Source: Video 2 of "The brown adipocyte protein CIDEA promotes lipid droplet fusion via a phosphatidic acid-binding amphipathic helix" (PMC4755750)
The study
The authors ask what CIDEA, a lipid droplet protein found in brown adipocytes, does to lipid droplets (the cell's stores of neutral lipid) and how it does it, using live imaging, mutant proteins, lipid-binding tests, simulations and yeast.

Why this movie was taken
It tests the effect of introducing CIDEA into cells that have not been differentiated into adipocytes. Undifferentiated mouse 3T3-L1 pre-adipocytes were infected with an adenovirus carrying the mouse Cidea gene and filmed from 6 h after infection. Lipid droplets are stained with BODIPY 493/503 and appear bright on a dark background; CIDEA itself is not labelled. Single greyscale panel showing several cells. Each frame is the maximum projection of a confocal Z-stack, taken every 2 min at 37°C. The printed clock runs from 00:00 to 07:16 (read as h:min, which fits 219 frames at 2 min). No scale bar is given.

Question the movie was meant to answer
How, if at all, do the number, size, arrangement and behaviour of lipid droplets change over time in pre-adipocytes given CIDEA?

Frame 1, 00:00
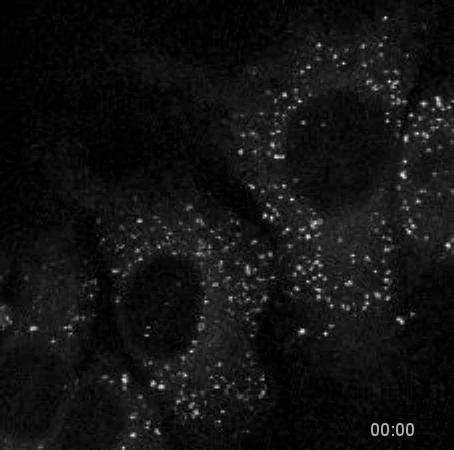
These are undifferentiated 3T3-L1 pre-adipocytes, which store little fat. In cells generally, lipid droplets form at the endoplasmic reticulum as a core of triglyceride and sterol ester wrapped in a phospholipid monolayer. They can grow by local lipid synthesis, by coalescing, or by passing lipid to one another. Brown adipocytes make CIDEA, and work on CIDE-family proteins in fat cells links them to droplet contacts where neutral lipid moves from a smaller droplet into a larger one. The adenovirus supplies CIDEA without the rest of the adipocyte programme, so the experiment asks whether this one protein can reorganise existing droplets.

At this point, 6 h after infection, the cells keep their neutral lipid in many tiny droplets. BODIPY marks them as separate points dispersed through the cytoplasm around the dark, droplet-poor nuclei; the few points over nuclei probably lie above or below them, since the Z-stack is projected. Most are near the resolution limit, so brightness is a poor guide to true size. Some sit in loose groups, but projection can make neighbours seem to touch, and no large droplet dominates any cell. Droplet load differs between cells, and the upper-left area has almost none. CIDEA is unlabelled, so which cells already express it is unknown; probably little has accumulated yet.

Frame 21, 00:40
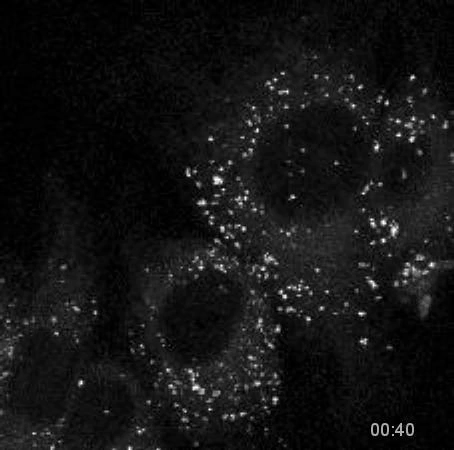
The droplets are being moved around and are starting to meet, but they are not yet clearly accumulating or growing. Their number and the spacing between neighbours in and around the upper cell are almost the same as at 00:00, and the individual points remain tiny. Small, bright groups do form along the upper cell's left margin and in its right-hand neighbour, but bright clumps that appear at one moment are often gone minutes later, so much of this grouping is probably reversible: droplets carried along microtubules meet and part again. Early CIDEA could be starting to hold some of them together, but unlabelled protein and projection overlap leave that open.

The cells themselves are also moving. The dark gap between the two central cells narrows and largely closes by about 00:26, and the right-hand cell presses against the upper one. This crowding reshapes the cytoplasm and could bunch droplets without any action of CIDEA, so clustering alone is weak evidence for it so far.

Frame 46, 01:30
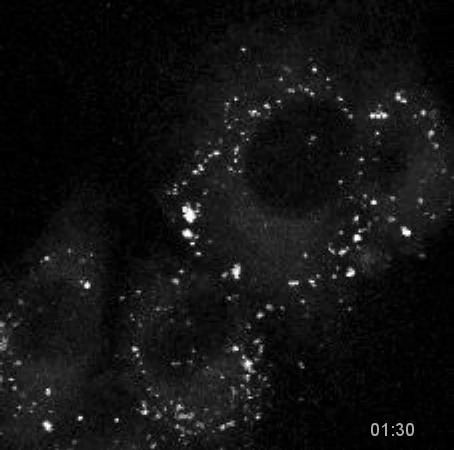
The droplets are now gathering into clumps that last, which goes beyond the reversible meetings described earlier. Along the left margin of the upper cell, scattered droplets draw into a row by about 01:04, then into a few compact, much brighter clumps that are still there at 01:30. Smaller clumps form where this cell meets the lower one and in the right-hand neighbour. Separate points become fewer and the cytoplasm below the upper nucleus is almost cleared, so existing droplets are probably being collected rather than new ones made.

The largest clumps are lobed, as expected of several droplets held together, though some may already be merging or exchanging lipid below the resolution limit. Newly made CIDEA tethering droplets that meet during transport would explain this persistence. Cell shape change could also bunch them, and focus drift could hide dim ones. The lower cell still keeps many tiny droplets on its far side, so cells, or regions within them, are not in step.

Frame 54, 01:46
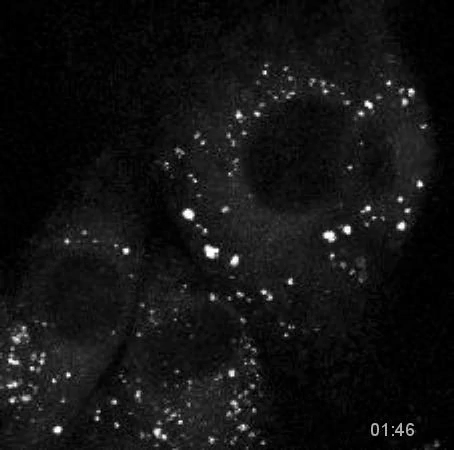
In the upper cell, the droplet clumps have lasted and are becoming more compact, the first hint that lipid is being consolidated as well as gathered. Along its left margin, the lobed clump seen at 01:30 gives way to rounder, bright bodies; three can be followed through most of the interval as they shift along the cell edge. On the opposite side below the nucleus, smaller droplets are replaced by two bright, rounded ones, and fewer faint points remain nearby. Tighter packing, fusion or lipid transfer between touching droplets could each explain this. CIDEA-driven transfer is plausible, but no single droplet is seen shrinking as its partner grows.

Droplets are still mobile: the short row at 01:40 is probably one or a few moving during the Z-stack, so such rows are not reliable evidence of tethering. The lower-middle cell keeps many tiny droplets. The left cell shows more, but it is also moving into view, so this need not mean new lipid synthesis.

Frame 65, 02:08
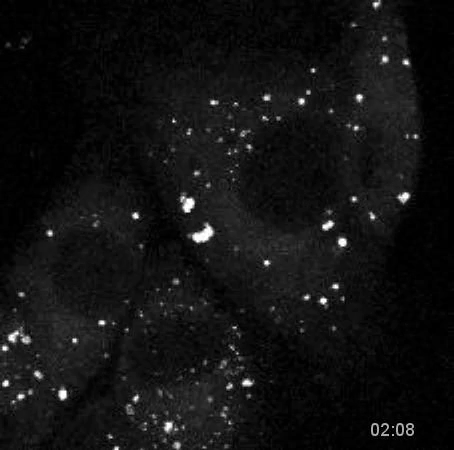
Droplets in the upper cell are being held together once they meet, but they are not fusing quickly. Of the three bright bodies along its left margin, the lower two close up by 01:50, join by about 01:54 and stay together to 02:08, so three bodies become two. The joined body is still lobed. Ordinary coalescence would usually round up within seconds, so this looks more like several attached droplets, perhaps exchanging lipid slowly through their contacts, as CIDEA would allow. Their irregular outlines also weaken my earlier reading of rounding as consolidation.

Meeting is not enough for joining: the two bright droplets below the nucleus come close around 01:56 but are clearly apart again by 02:04.

Above the nucleus and in the left cell, crowded tiny droplets give way to fewer, brighter ones. That fits gathering or lipid transfer, though cell movement and focus contribute. The lower-middle cell still keeps many tiny droplets.

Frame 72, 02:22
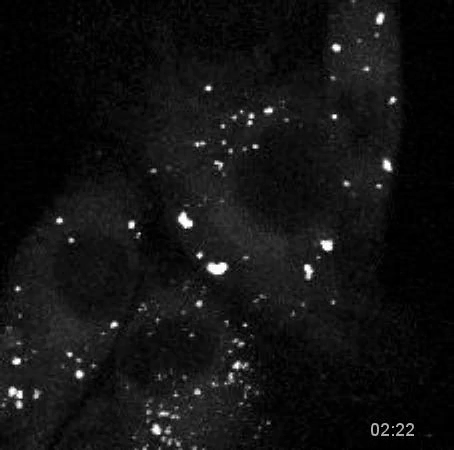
Droplets in the upper cell are now being collected at a second site, below its nucleus, so the change is no longer confined to the left margin. Several separate droplets there draw together by about 02:16 and remain a compact, two-lobed body at 02:22. The bright pair that met and parted earlier closes up again and apparently joins between 02:20 and 02:22, too recently to show whether this contact will last. Repeated encounters during transport, with some contacts retained, would produce this pattern, and CIDEA probably favours retention.

Along the left margin, both large bodies persist as they travel down the cell edge, still lobed, which again argues against rapid coalescence. A small droplet approaches the lower one, which looks larger at 02:18, but small droplets lie apart from it afterwards, so stable capture is unproven.

Tiny droplets above the nucleus mostly rearrange. In the lower-middle cell some now form brighter groups, perhaps early clustering, though many remain separate.

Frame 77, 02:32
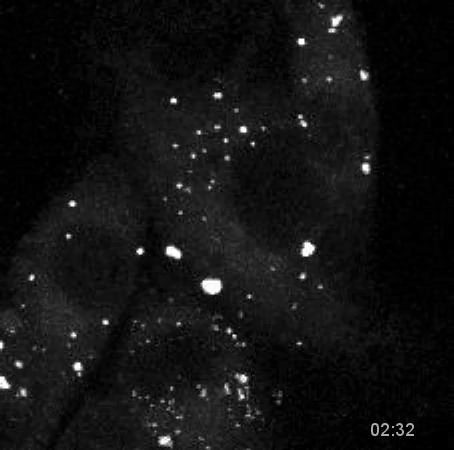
The upper cell is now consolidating its droplets at both collecting sites, though the contacts are still being remade. Below the nucleus, the upper of the two bodies opens into several separate droplets at 02:24, so the join reported at 02:22 did not hold. These droplets regroup by 02:28 into one compact, still lobed body, and the other body is no longer seen apart from it, so it has probably been drawn in. Attachment therefore looks reversible at first and firmer as more contacts form.

Along the left margin, a small droplet travels beside the lower large body for several minutes and is no longer separate at 02:32, when that body is bulkier and smoother. Capture is likely, but the body was plainly lobed at 02:30, so its new roundness could be fusion, lipid transfer or merely a turn in projection.

Droplets beside the nucleus stay small and scattered, and the lower-middle cell still holds many tiny ones around a few brighter groups. Gathering remains local.

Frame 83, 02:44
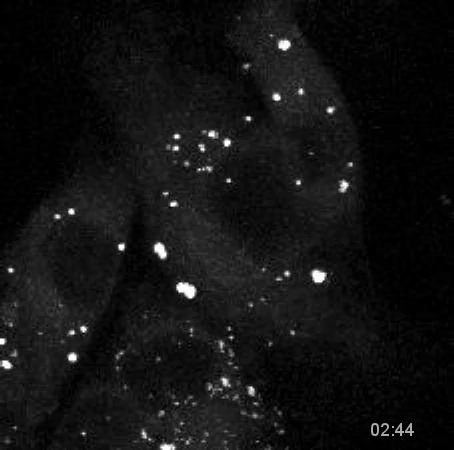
Droplets in the upper cell are staying attached without fusing. Both large bodies on its left margin remain two-lobed from 02:34 to 02:44 while their long axes swing round, so each pair tumbles as one unit. The roundness I noted at 02:32 was therefore probably a turn in projection, not fusion. Contacts that survive this tumbling suggest real tethering rather than chance overlap. CIDEA at the contact is a plausible tether, and slow lipid transfer may be under way, but neither lobe clearly shrinks.

The body below the nucleus changes from three lobes to two, then looks compact by 02:42 as it moves away from the nucleus. Given the tumbling, that is weak evidence of merging. Small droplets come close to it, yet some remain separate, so proximity still does not guarantee capture.

Tiny droplets beside the nucleus draw into a looser group above and to its left, probably through transport and cell reshaping. The lower-middle cell still holds many tiny droplets, so consolidation remains uneven between cells.

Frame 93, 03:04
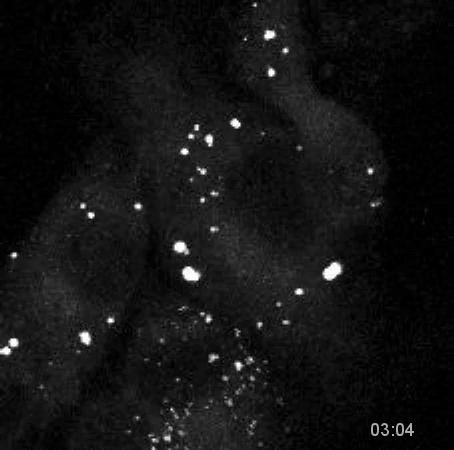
Droplets in the upper cell remain attached, and two pairs now change as expected if lipid is passing between partners. In the upper body on the left margin, the smaller lobe was about four-fifths as wide as the larger at 02:44; it is about half as wide by 03:00, and at 03:04 one round droplet carries only a tiny bud. The body below the nucleus follows a similar course: it shows two similar lobes at 02:48–02:50, but from 02:54 to 03:02 the smaller is only a little over half as wide. Slow flow from a smaller droplet into a larger one through a CIDEA-held contact would produce this one-sided shrinkage. However, small neighbours come and go around the upper body near 02:58, so partner exchange or tumbling could contribute. The broad two-lobed look below the nucleus at 03:04 is larger than in the frames just before, so that droplet probably moved during the Z-stack.

The lower left-margin body still tumbles as a two-lobed pair.

Beside the nucleus, the crowd of tiny droplets thins to fewer points, some brighter, probably by gathering, though focus may contribute. In the left cell, two droplets close up around 02:54–02:58 and form one larger lobed body, so consolidation is reaching another cell. The lower-middle cell still lags, with many tiny droplets.

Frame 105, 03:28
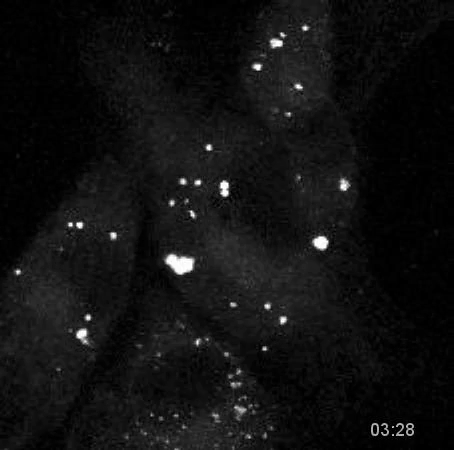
The upper cell now shows its best evidence so far that attached droplets become one. Below its nucleus, the smaller lobe is reduced to a small bud by 03:06, and the body is round by 03:12. Apart from elongation at 03:14–03:16, while it moves quickly, it stays nearly round to 03:28. A tumbling pair should have shown two lobes again, and the round droplet holds about as much lipid as both lobes did before the bud shrank, so the partner was probably emptied into it, as slow CIDEA-driven transfer would do.

On the left margin, the lower pair becomes strongly unequal, a large droplet with a small bud at 03:20, as transfer would predict. The upper droplet's bud is gone by 03:12. A separate small droplet already lay beside it while the bud was still attached at 03:06, so that droplet is not the detached bud; it touches at 03:10 and may have been captured too. The two bodies then join into one lobed cluster by 03:28, too recently to judge its stability.

Smaller droplets also pair beside the nucleus and cluster at the opposite margin, so gathering continues alongside growth. The lower-middle cell still lags.

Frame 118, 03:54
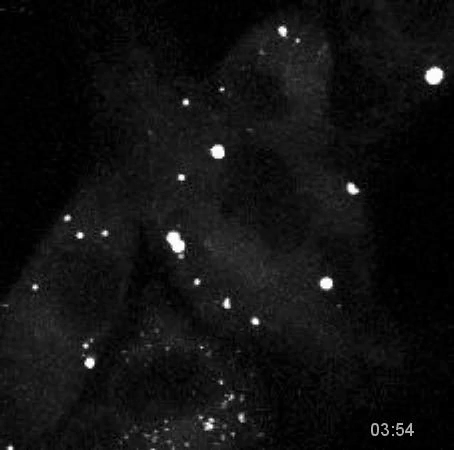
The upper cell is now turning attached droplets into single larger ones, and beside its nucleus the change is gradual enough to look like lipid transfer. The two similar lobes there become unequal by 03:32, leave only a bud on a larger body from about 03:36 to 03:50, and end looking round at 03:54. Flow from the smaller partner into the larger through a CIDEA-held contact would produce this slow, one-sided loss; direct coalescence should round up far faster. Tumbling or capture of neighbours could contribute, since nearby small droplets also dwindle.

The joined cluster on the left margin holds, but its several lobes reduce to two that tumble together. The droplet below the nucleus elongates from 03:38 to 03:42 while it travels, then is round again at its former size; movement during the Z-stack probably explains this, and its steady size supports the merger inferred earlier.

The left cell also now has one rounder main droplet. The very large droplet at upper right arrived with another cell, so its growth was not seen. The lower-middle cell keeps its tiny droplets, perhaps because it has little CIDEA.

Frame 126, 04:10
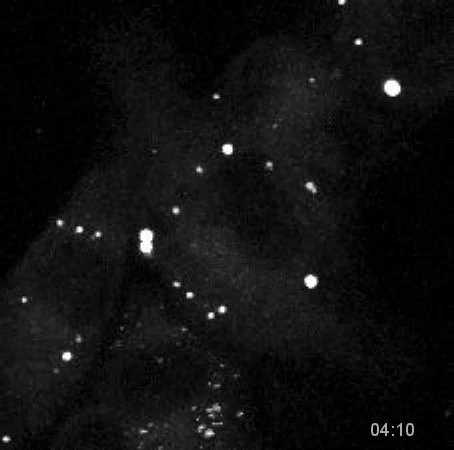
The upper cell is keeping its large droplets in contact, but the merger beside its nucleus was not finished. The body there that I called one round droplet at 03:54 is elongated by 03:56 and plainly two-lobed, with unequal lobes, at 04:04. It was probably a pair seen end-on, or it had just captured a neighbour. It looks round again at 04:08 and 04:10, which could be late merging or another turn.

The left-margin pair tumbles through a wide angle, and its lobes show a deep waist at 04:04 yet stay together, so the attachment is durable. The lobes remain similar in size. In CIDE-family work, higher pressure in the smaller droplet drives lipid into the larger, so near-equal partners should exchange little net lipid.

The droplet below the nucleus remains round, which further supports its earlier merger. Small droplets along the lower edge bunch near 04:00 but spread again, so their contacts are still reversible. The lower-middle cell keeps its tiny droplets.

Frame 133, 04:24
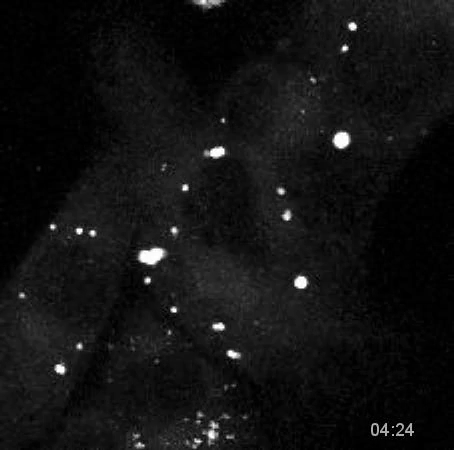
The upper cell's droplets remain tethered and mobile, but few are growing. The left-margin pair swings from lying along the cell edge to lying across it and never separates. Its lobes look less equal at 04:16 and 04:24, but at 04:22 they are similar again, so this is probably tumbling rather than net lipid transfer. A small droplet stays close to the pair from 04:14 to 04:16 yet appears to be separate at 04:24, so even a large cluster does not capture every neighbour.

At the nucleus, the body that looked round at 04:10 elongates slightly by 04:16 and shows a bud and a fainter tail at 04:24. Its merger is therefore unfinished, or it has met a new partner, although movement during the Z-stack may stretch it. Along the lower edge, small droplets keep pairing and parting; two that are single at 04:22 both look elongated at 04:24, more likely because they moved during the Z-stack than because new pairs formed.

In the upper-right cell, the very large droplet travels toward the upper cell, farther than its small neighbours, so transport within its own cell probably adds to cell movement. It does not visibly grow. The lower-middle cell still holds tiny droplets.

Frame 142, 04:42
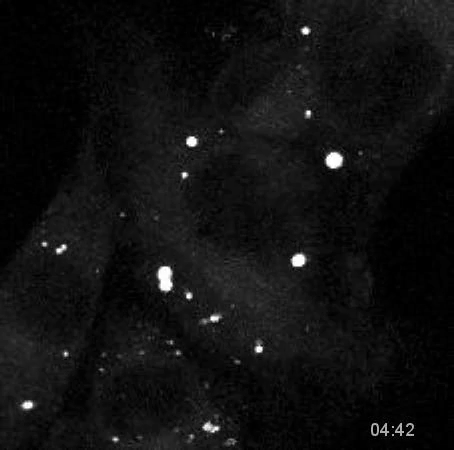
The upper cell is consolidating again, and next to its nucleus a smaller partner has probably drained into a larger one. The body there is elongated or budded in every view from 04:26 to 04:34, then round in every view from 04:36 to 04:42. Loss over several minutes fits CIDEA-mediated transfer better than rapid coalescence. The faint tails at 04:26–04:28 change sides, however, so movement during the Z-stack exaggerates them, and tumbling has misled me here before.

The left-margin pair probably captures neighbours. The small droplet just below it at 04:24 is no longer separate at 04:28, when the pair has an extra bulge; another touches it at 04:32 and is gone by 04:36. The small droplet I had thought escaped may thus only have been delayed. The pair keeps two lobes while turning, so tethering still outlasts merging.

Two droplets on the nucleus's other side disappear, reappear close together and vanish again, so they probably left the imaged depth rather than losing lipid. In the lower-middle cell, tiny droplets give way to a brighter lobed clump, perhaps late gathering, though focus and the field edge could contribute.

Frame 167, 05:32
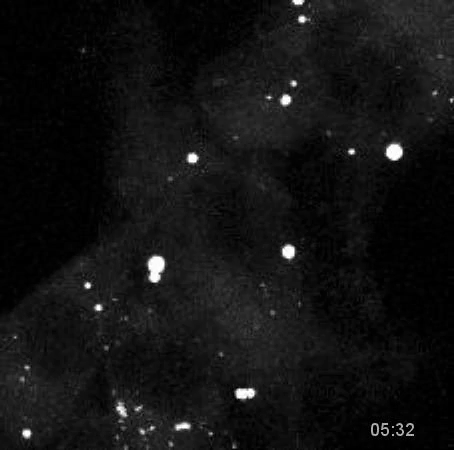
The upper cell's left-margin pair has broken its balance, probably first by capture and then by slow lipid transfer between held droplets. Its lobes are nearly equal at 04:42 and clearly unequal by 04:58, but until about 05:14 the larger lobe grows while the smaller keeps its size, so captured neighbours probably supply the early gain. From about 05:18 the smaller lobe shrinks, to about two-thirds of its partner's diameter by 05:32, while the pair's combined volume stays roughly constant. That is the best case yet for transfer: once one droplet is larger, higher pressure in the smaller should push lipid across a CIDEA-held contact, and the difference should reinforce itself. Capture may still contribute, since a small droplet travels down the margin, sits beside the pair at 05:24 and is no longer separate at 05:32.

The large droplet below the nucleus elongates in single frames, most strongly as a streak at 05:02, but is round and the same size before and after, so it was probably moving during the Z-stack rather than holding a partner. A new two-lobed body appears near the lower-middle cell at 05:32, its origin unseen.

In the upper-right cell, a lobed body at 05:24 looks round by 05:32, while the very large droplet moves away without growing. The lower-middle cell still holds many tiny droplets.

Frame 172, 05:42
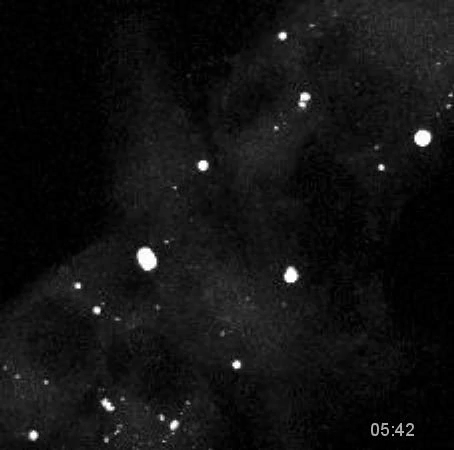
The upper cell is keeping its unequal left-margin pair attached, and lipid may still be passing into the larger droplet. The smaller partner swings from one side of the larger to the other by 05:38 and is still a distinct bud at 05:40, about six-tenths as wide as its partner. At 05:42 the body is a smooth oval. That could be late merging, but the bud may simply lie partly in front, so one frame cannot decide. Two faint droplets, one near this pair and one near the droplet beside the nucleus, come close but stay separate. The droplet below the nucleus gains a bulge at 05:42; its similar stretches at 05:02 and 05:30 left it round and unchanged in size, so movement during the Z-stack is likelier than a new partner.

In the upper-right cell, the droplet that looked merged at 05:32 is two-lobed from 05:34 onward while its visible neighbours stay apart, so it was probably a pair seen end-on. The "two-lobed" body near the lower-middle cell is one smaller droplet from 05:34, probably caught moving during the Z-stack. The lower-middle cell retains its lobed clumps among fewer visible tiny droplets, suggesting slow, late gathering.

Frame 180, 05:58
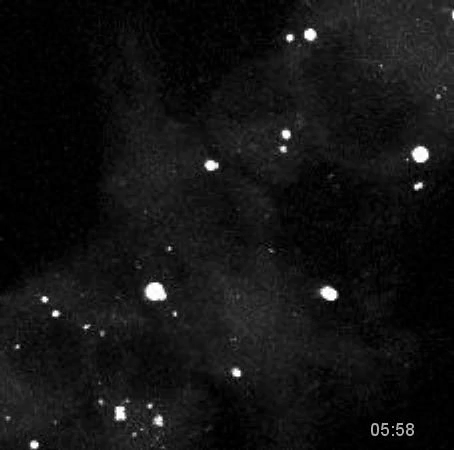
The upper cell is holding its unequal left-margin pair together, with lipid probably still passing slowly into the larger droplet. The smooth oval at 05:42 was not a merger: a distinct small bud is back by 05:46, a little under six-tenths as wide as the large droplet, swings round it by 05:52, and is only a shallow bulge at 05:58. Its volume has fallen by about a fifth since 05:32–05:40 while the pair's combined volume has not fallen, which fits continuing CIDEA-mediated drainage. The bulge may be partly hidden, and capture of passing small droplets could add lipid.

The droplet below the nucleus alternates between round and elongated as it travels outward. It keeps returning to the same size, so this is probably movement during the Z-stack rather than a held partner. The one beside the nucleus gains a small bud by 05:58.

In the upper-right cell, the unequal pair stays joined through most of the interval but has plainly separated by 05:58. Even contacts lasting tens of minutes can therefore fail, perhaps when transport forces pull before enough CIDEA has gathered there. The lower-middle cell's clumps persist.

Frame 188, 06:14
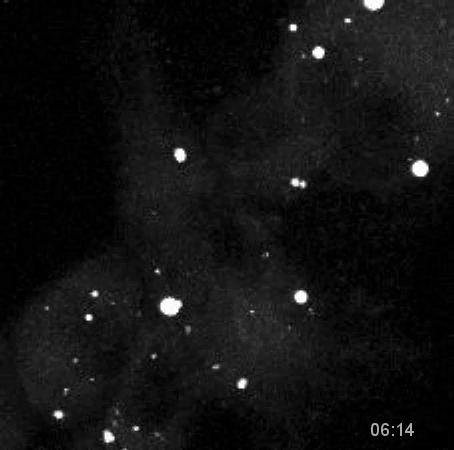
The upper cell's larger pair is still draining slowly, while its other large droplets keep their size. The left-margin bud stays attached as it tumbles, and narrows from a little over half of the large droplet's diameter at 06:00–06:06 to under half at 06:08–06:14. The pair's combined volume shows little change, so lipid is probably passing through a CIDEA-held contact, slowly and near the limit of what can be resolved. A faint neighbour passes without visible capture.

The droplet below the nucleus is elongated at 05:58–06:00, at 06:04 and strongly at 06:10, but is round between and returns each time to the same size as it moves back inward. A tumbling pair would look elongated in most views, so this is probably one droplet moving during the Z-stack, not a new merger.

The droplet beside the nucleus apparently jumps a long way by 06:00, faster than tethering or lipid flow would move it, so motor transport is likely. It looks round at 06:08, then oval from 06:10, so merger is unproven.

In the upper-right cell, the unequal droplets apart at 05:58 meet by 06:04, part slightly at 06:08 and touch again at 06:14 while travelling together. The contact failure I reported may therefore be reversible loosening.

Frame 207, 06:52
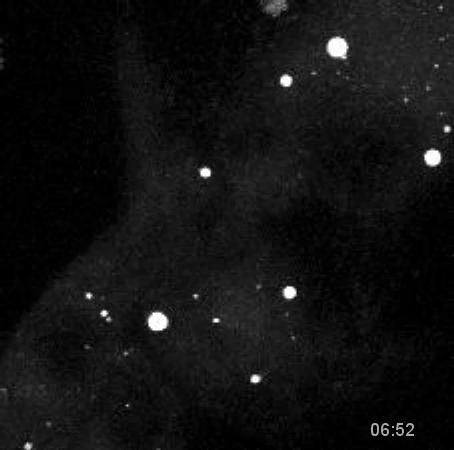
The upper cell now appears to finish merging its left-margin pair, and the pace fits slow lipid drainage through a held contact. The bud is distinct at 06:14, smaller at 06:26 and only a slight bulge by 06:32–06:40; the droplet is round at 06:46 and 06:52. It looks oval at 06:38, but so does the droplet beside the nucleus in that frame, so movement during the Z-stack is likely. Shrinkage over about half an hour, as the bud swings round its partner, argues for CIDEA-mediated transfer rather than rapid coalescence. A detached bud remains possible. So small a bud would add little volume, so the large droplet need not visibly enlarge.

The droplet below the nucleus stays round except for brief stretches at 06:18 and 06:30, and its size does not change, which supports its earlier merger. The one beside the nucleus is strongly elongated at 06:26 and less so at 06:38, with a brief bud at 06:46, but is round at the same size in nearly every other view. It is probably one droplet that moves quickly, perhaps meeting a small neighbour at times.

The unequal pair in the upper-right cell stays joined at 06:20, then fades from view, probably leaving the imaged depth. The lower-middle cell's clumps are also lost from view, probably as the cells move, so their fate is unknown.

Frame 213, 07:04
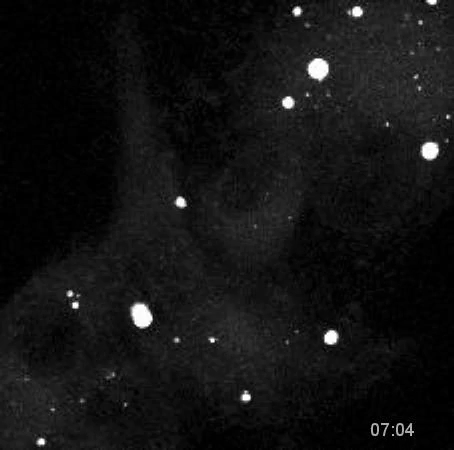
The cells are still turning encounters into attachments, clearest in the upper-right cell, where a large droplet near the field edge probably captures a neighbour. The smaller droplet lies apart at 06:52, closes in at 06:54, forms a bulge or bud that dwindles from 06:56 to 07:02, and is gone by 07:04. CIDEA-mediated drainage would fit: cells making untagged Cidec, a relative of CIDEA, empty donor droplets within minutes (PMC9989828). The partner may instead have turned behind or detached, since small points remain nearby. A second, very large droplet keeps a tiny companion as it travels with its cell, suggesting loose attachment.

The upper cell's left-margin droplet is round at a constant size until 07:02 but plainly oval at 07:04. No sizeable droplet joins it, and a hidden partner that large should have shown in the earlier views, so it probably moved during the Z-stack and the merger seen at 06:52 stands. The droplet below the nucleus likewise elongates at 07:02 along its rapid path and rounds by 07:04, probably a motion effect. Two small droplets beside the lower-left nucleus draw closer without joining.

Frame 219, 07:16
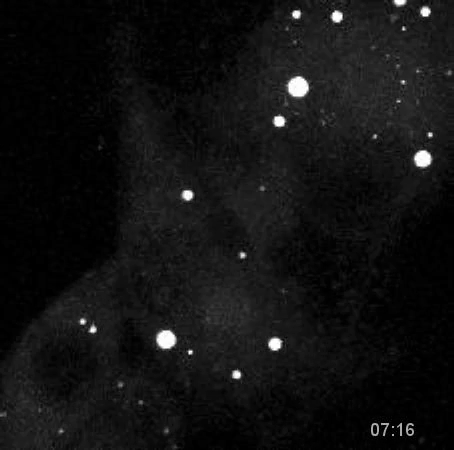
The upper cell ends the movie with its neutral lipid held mainly in a few large, round droplets, and the merger on its left margin holds. That droplet is round in every view from 07:06 to 07:16 as it travels, back at the size it had before the oval at 07:04, which confirms motion during the Z-stack rather than a hidden partner. Its volume is about that of the unequal pair before the bud emptied, as expected if the smaller droplet's lipid passed into the larger. The droplet below it loses its small bud and is round by 07:16, through drainage, detachment or a turn.

Small droplets still meet without always being captured. Two tiny ones near the large droplet come together at 07:10 and appear as a single point by 07:16, still apart from it. The pair beside the lower-left nucleus also travels together unmerged.

Across the movie, scattered droplets gather, stay attached, and some slowly become one. This fits CIDEA tethering droplets and passing lipid between them, but without a control or labelled CIDEA the movie alone cannot prove it.

